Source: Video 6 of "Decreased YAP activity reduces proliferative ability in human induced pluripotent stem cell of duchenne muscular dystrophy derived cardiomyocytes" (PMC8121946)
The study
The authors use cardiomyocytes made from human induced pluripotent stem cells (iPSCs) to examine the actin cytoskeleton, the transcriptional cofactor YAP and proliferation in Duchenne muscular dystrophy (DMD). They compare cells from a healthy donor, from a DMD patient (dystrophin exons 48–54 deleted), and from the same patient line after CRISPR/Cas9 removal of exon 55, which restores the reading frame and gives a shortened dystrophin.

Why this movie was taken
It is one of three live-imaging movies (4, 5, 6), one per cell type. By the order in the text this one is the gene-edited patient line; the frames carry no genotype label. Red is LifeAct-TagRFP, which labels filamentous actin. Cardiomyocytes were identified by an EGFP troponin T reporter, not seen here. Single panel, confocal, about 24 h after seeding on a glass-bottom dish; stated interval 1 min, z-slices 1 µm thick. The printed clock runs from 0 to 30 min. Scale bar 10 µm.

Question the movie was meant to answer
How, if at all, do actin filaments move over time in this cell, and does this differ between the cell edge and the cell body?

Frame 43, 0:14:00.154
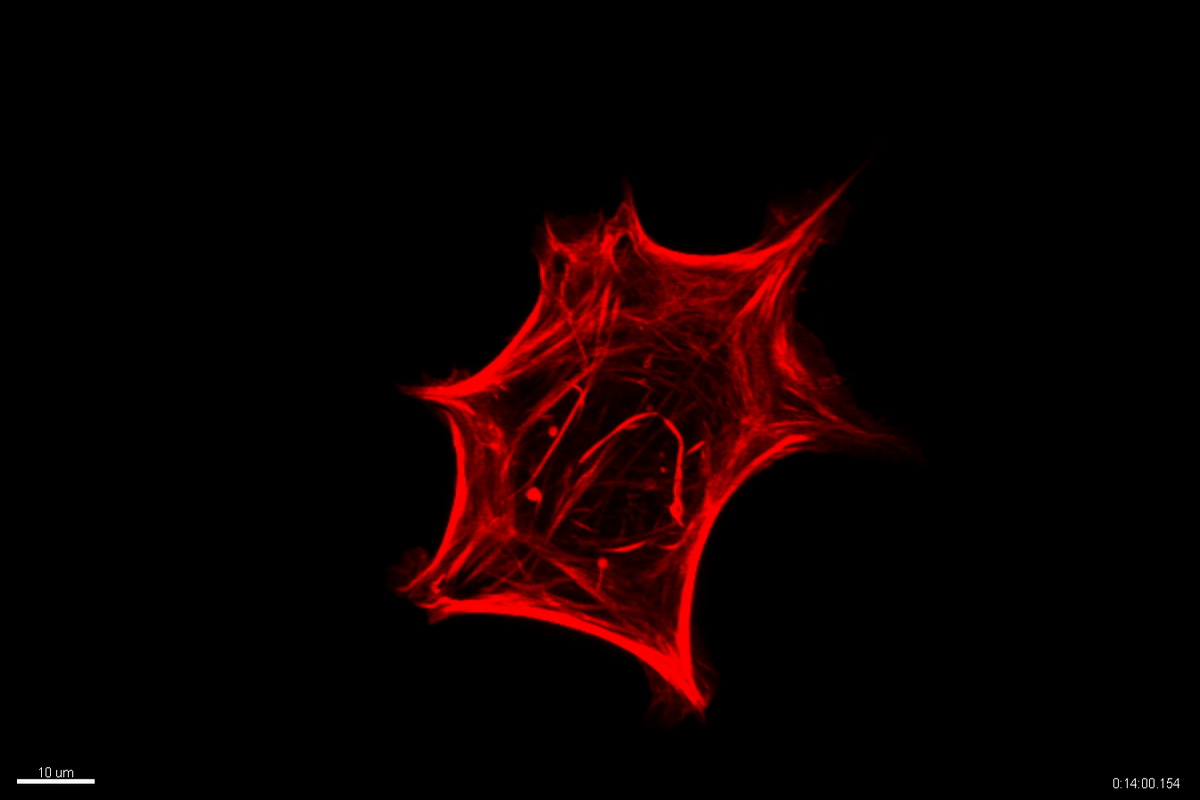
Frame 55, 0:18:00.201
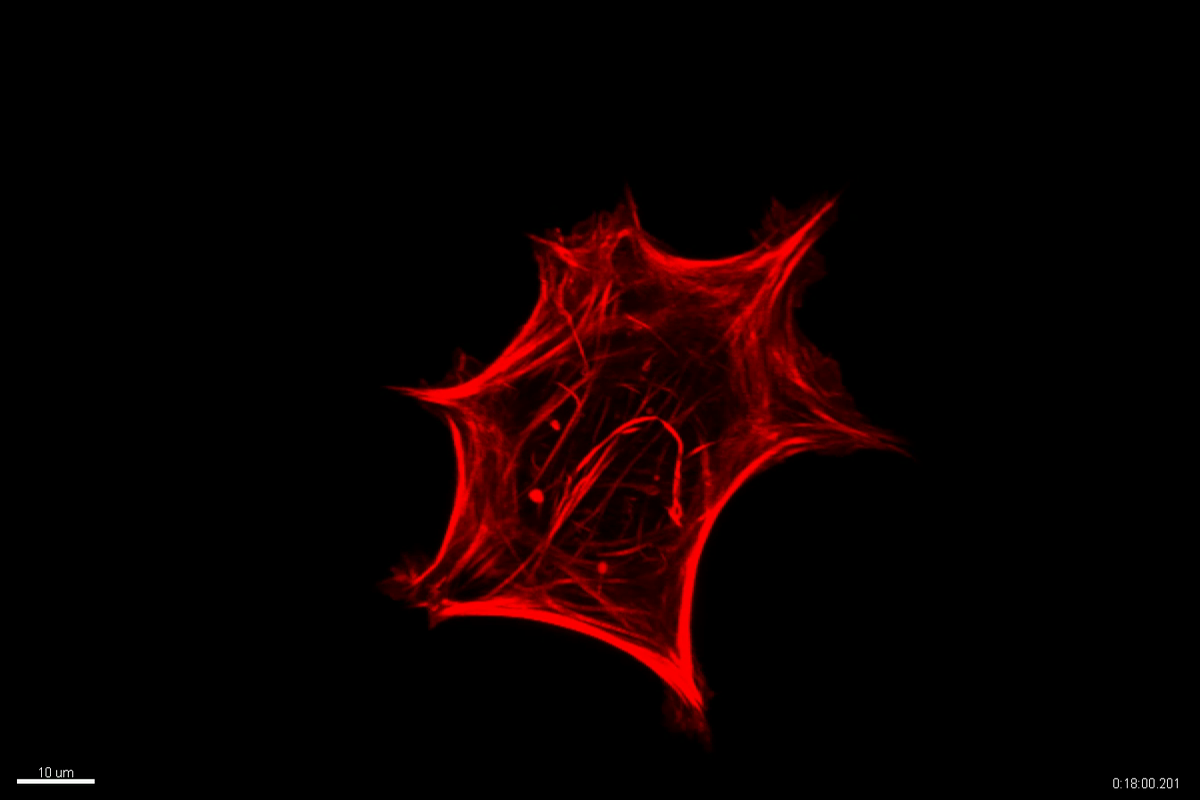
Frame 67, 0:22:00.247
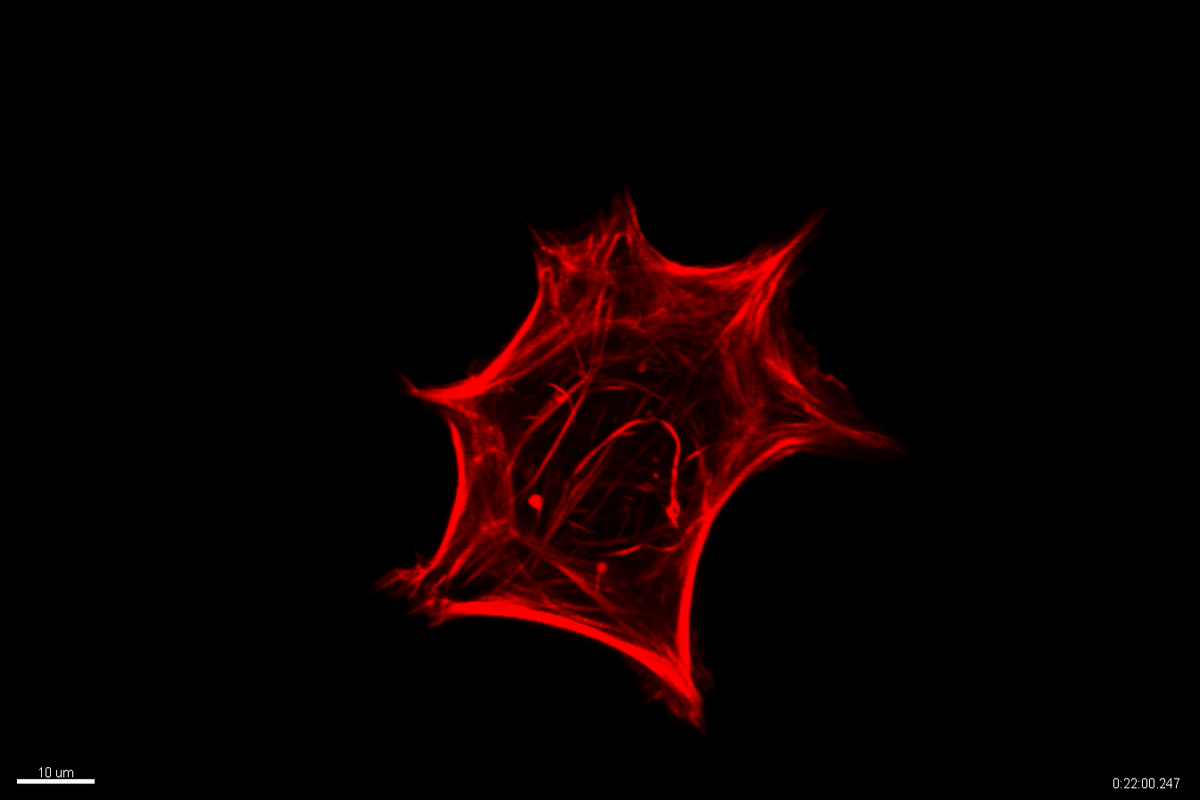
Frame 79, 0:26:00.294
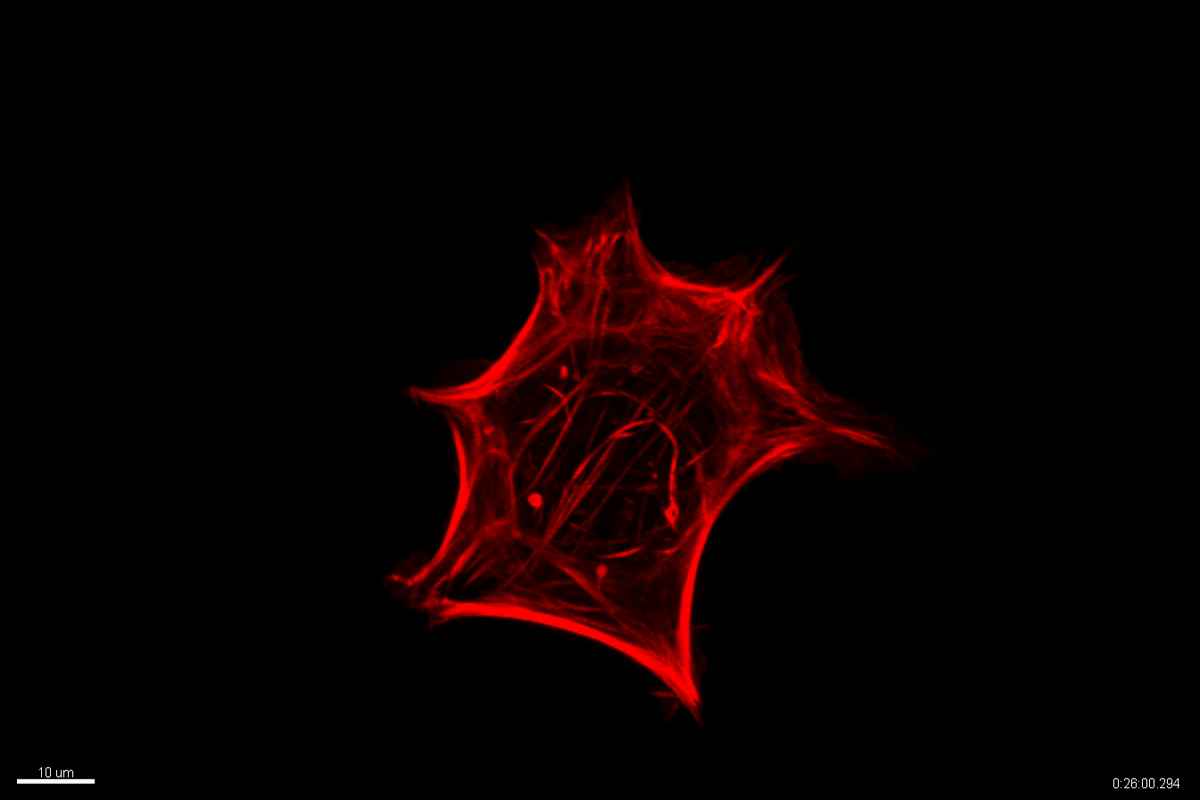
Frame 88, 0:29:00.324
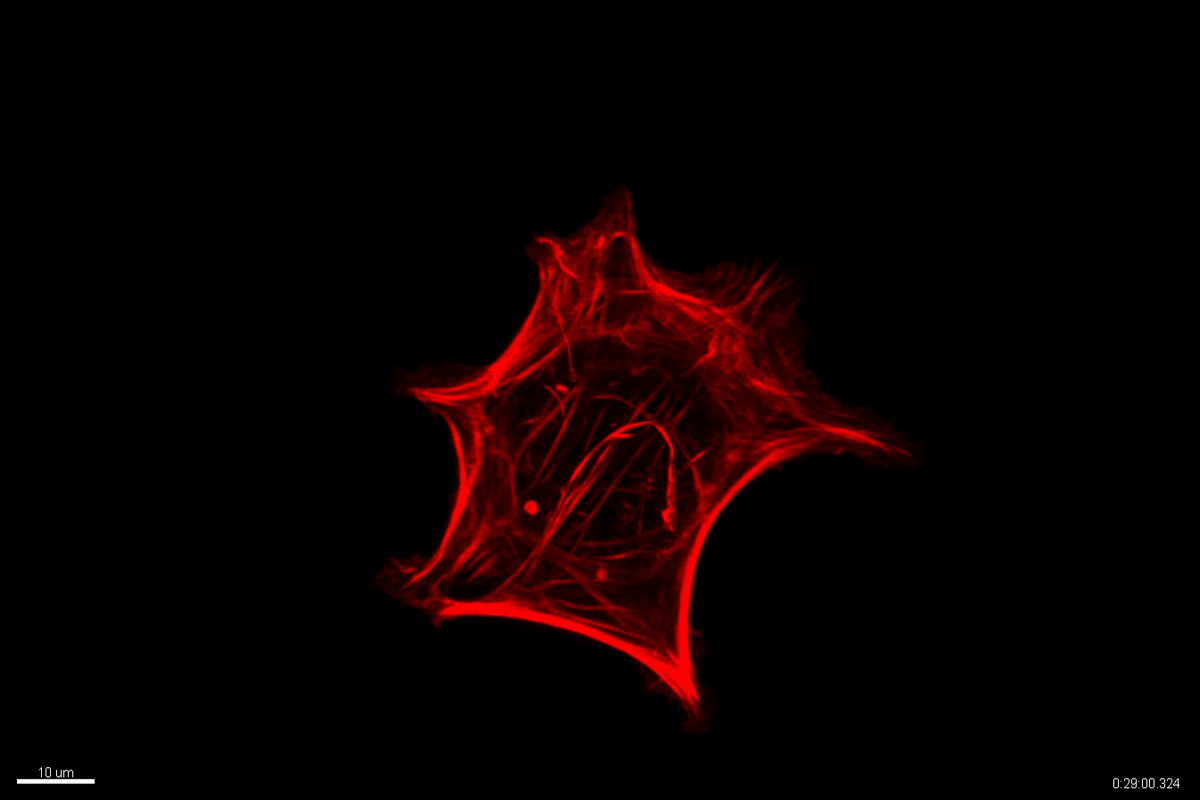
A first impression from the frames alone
A failing tensed corner passes from slow retraction to buckling to a protrusive fan within about 15 min. Seen: the long tip shortens stepwise. At about 24-27 min the bundles behind it shorten into wavy, crumpled strands. The dense junction then breaks up, and by 28-29 min spikes and faint veils fill the margin outside. Small veils already stand outside the arc at about 25-26 min, while the arc is still recognisable. Established: retracting edges usually round up or leave retraction fibres, and local tension loss can permit protrusion. Inference: either slackening releases actin assembly, or early protrusive activity and adhesion turnover weaken the corner first. The early veils make the order a real question.

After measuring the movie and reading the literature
Collapsing cell corner leaves a fan, barely protrudes
In one gene-edited heart muscle cell, one corner lost its long tip and its actin cables pulled inward, and most of the faint spiky fan then seen there lay on ground the cell already covered, with only small outward pushes no stronger than elsewhere on its edge.

One corner in one cell is all this rests on, and its cause cannot be tested: no adhesion, myosin or force marker, no z-stack, one image a minute.

The corner of this gene-edited cardiomyocyte does fail. The faint tip edge starts back at 13 min; dense tip and arc give way at 19-21 min, at 1.7 and 0.5-0.8 um/min. Four other arcs of the cell move less than 0.4 um net. From 21 to 26 min the bundles below the junction lose common direction, 0.82 to 0.48, while lower-left bundles do not. They look wavy, then splay; buckling and break-up cannot be separated.

'Protrusive fan' overstates what follows. Only 2-9% of the fan lies outside the cell outline of 23 min, and most stands where dense actin was at 20 min. From 23 to 29 min the corner loses 37 um2 and gains 5.5-10; the same measure reports 46-50 um2 gained when a veil visibly grew in the first ten minutes. Against a pure leftover, 16-22% of the fan was vacated and refilled, and the margin advanced 1.7-1.9 um at two places. But advances of at least 1.5 um in two minutes make up 4.6% of readings in this sector after 24 min, 11.7% in the same sector before 20 min and 4.1% elsewhere, so there is no burst. The best reading is contraction that uncovers thin material, with ordinary ruffling going on.

Over the arc, retreat precedes the new veil by 4-5 min. On the tip flanks veils occur from the start, so early veils at 25 min are no herald. Neither proposed cause is supported, and neither can be excluded.

The full sequence appears in 0 of 5 other movies. By eye, movie 2 shows a narrowing arm leaving a spike fan and movie 3 a lost square corner with later veils; movies 4, 5 and 8 show no failing tensed corner. Nothing ties the event to genotype.

The paper reports edge speeds only. Figure 7C shows this cell at its starting shape with the speed box just below the failing corner; whether collapse affects that speed is untested. Figure 4 and Supplemental Figure VIII do not show it. The last movie frame repeats the first. Retraction fibres on retraction, and reversal after retraction, are in print. What is left is a single example of ordinary corner retraction in a new cell type.

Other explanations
(1) Slackening releases actin assembly: about 12%. For: arc retreat precedes its veil by 4-5 min; some ground is refilled. Against: large advances in the sector are rarer at 24-29 min (4.6%) than at 0-20 min (11.7%) and equal the rest of the edge (4.1%). Tension itself untested.
(2) Early protrusion or adhesion turnover weakens the corner: about 13%. For: flank veils and frequent advances (11.7%) precede collapse. Against: 9 of 12 other sectors also show such advances while the 4 measured arcs hold; the arc veil is absent at 22 min, after retreat began. Adhesion turnover without protrusion cannot be tested here.
(3) Focus, projection, bleaching or drift artefact: about 5%. Four control arcs static, registration irrelevant; but without z planes, thin material hidden by the dense arc cannot be excluded. Phototoxicity as trigger cannot be excluded.

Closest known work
Nearest opened: PMC4766498 (passages), fibroblasts: washout-triggered retraction gives lamellipodium loss, retraction fibres and condensed stress fibres; Y-27632 gives stress fibre loss with protrusion. Same: retraction leaves fibres. Differs: drug driven, whole edges. PMC8942371 (passages): protrusions and retractions are usually followed by reversion. Same: small re-advance after retreat. Differs: no tensed corner or bundle waviness in passages read. Abstract only, not opened: PMC6307863 (arc-like muscle stress fibres in human cardiomyocytes), PMC4167701 (lamellipodia cycles by filopodia). Left as new: only the setting, one spontaneous corner in one edited iPSC cardiomyocyte, with wavy bundles before break-up.

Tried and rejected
Protrusive burst after collapse: rejected by the ray test. Pure remnant with no growth: rejected by refilled ground, 16-22%. Perinuclear registration jumped late. First upper-left arc fit failed, replaced by a fixed-threshold edge. Coherence cannot separate buckling from break-up. Brightest-point junction tracking jumps, so gives no speed. Texture motion near zero is weak evidence in dim compressed areas. Other movies judged by eye only. Seven literature searches, whose hits were judged by title and abstract, found no spontaneous corner failure followed by a fan.

